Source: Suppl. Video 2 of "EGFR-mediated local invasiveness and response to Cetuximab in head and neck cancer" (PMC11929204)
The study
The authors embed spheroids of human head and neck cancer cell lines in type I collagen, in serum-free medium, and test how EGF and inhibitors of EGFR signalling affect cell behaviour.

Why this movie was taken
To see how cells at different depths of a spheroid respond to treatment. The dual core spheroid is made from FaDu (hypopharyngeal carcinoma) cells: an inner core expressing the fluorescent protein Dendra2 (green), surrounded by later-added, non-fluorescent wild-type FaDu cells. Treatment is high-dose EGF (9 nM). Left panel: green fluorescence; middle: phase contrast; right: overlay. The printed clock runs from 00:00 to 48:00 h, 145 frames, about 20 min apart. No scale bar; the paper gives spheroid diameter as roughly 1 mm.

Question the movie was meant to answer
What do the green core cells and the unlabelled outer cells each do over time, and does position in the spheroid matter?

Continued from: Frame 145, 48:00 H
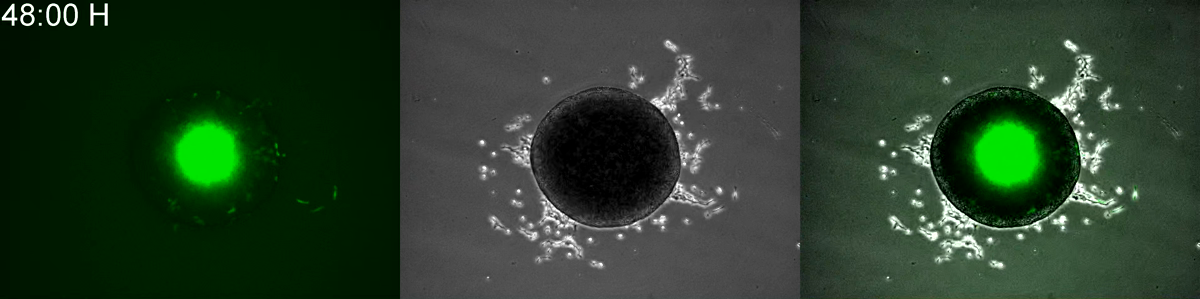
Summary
FaDu cells form a cohesive spheroid whose wild-type shell meets collagen first. For about nine hours the shell stays sealed while the spheroid widens by about a tenth, a swelling that a companion spheroid without invasion shares. A Dendra2 cell leaves the core margin from about 06:40, crosses much of the shell at roughly 5–8 µm per hour and stalls inside the rim by 16:40. A bud breaks the rim at 09:20 and lengthens into an attached chain from about 11:40. A second group emerges opposite at 17:00, withdraws, and returns from 18:00; after 24:40 exits multiply. From about 28:40, invaders increasingly part into small groups and apparently single cells.

The main Dendra2 core stays central and nearly constant in width, but from about 22:00 more labelled cells appear in the shell. Faint Dendra2 signal reaches an invading group by 30:00–34:40, brighter cells enter the collagen from 35:40, and three elongated labelled cells lie well out by 48:00. The shell darkens, but death is not shown. Cell sizes suggest a spheroid nearer 0.3–0.5 mm than 1 mm.

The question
The movie answers this partly. Outer cells supply most invaders: the first bud at 10:00, two groups by 22:20, and dispersed cells around much of the rim by 40:40–48:00. Most Dendra2 cells remain in the core, while a few cross the shell and leave late (34:40–48:00). Position therefore appears to matter, probably through access to collagen, although gradients of ligand, antibody and oxygen could contribute.

The companion movies change how far EGF can be credited. This spheroid is the third of three: the first never invades, and the second makes its first exit at about 10:20, releases cells around much of its rim by about 20 h, and has Dendra2 cells through its shell and outside by 16:00–24:00. The likeliest order is control, EGF, and EGF plus Cetuximab, so this movie probably shows invasion that is delayed and reduced, not the full EGF response. In other work Cetuximab blocks the EGF-induced loss of contacts in FaDu cells [PMC6177200]; leftover signalling could explain the escape here. The order is inferred, each condition is one spheroid, and starting sizes differ. If it is right, weak exit by core cells reflects restrained signalling as well as depth.

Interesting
First, invasion starts at few sites although the whole rim faces collagen (10:00–22:20), and starts at about the same time as in the widely dispersing companion. Treatment may therefore change how many cells exit more than when the first does. Weak junctions, local collagen structure, leader cells or uneven receptor blockade could set the exits. I am confident of the pattern, not its cause; imaging E-cadherin, collagen and ERK activity before exit would test it.

Second, one Dendra2 cell can be followed from the core margin to the inner rim (06:40–16:40), which argues that at least some labelled cells migrate through the shell. Others may have mixed in during assembly. Photoconverting only core Dendra2, then tracking cells in three dimensions, would establish origin.

Third, the spheroid ends nearly a fifth wider than at 00:00 despite losing cells, whereas the non-invading companion stops widening after about nine hours. The inner shell darkens throughout, the centre lightens until about 15 h and then darkens too, and the core's Dendra2 dims and later brightens. Proliferation, denser packing, reporter accumulation, focus or deep stress could contribute. Widening is fairly secure; the cause is not. Z-stacks with EdU, hypoxia and death markers would separate these.

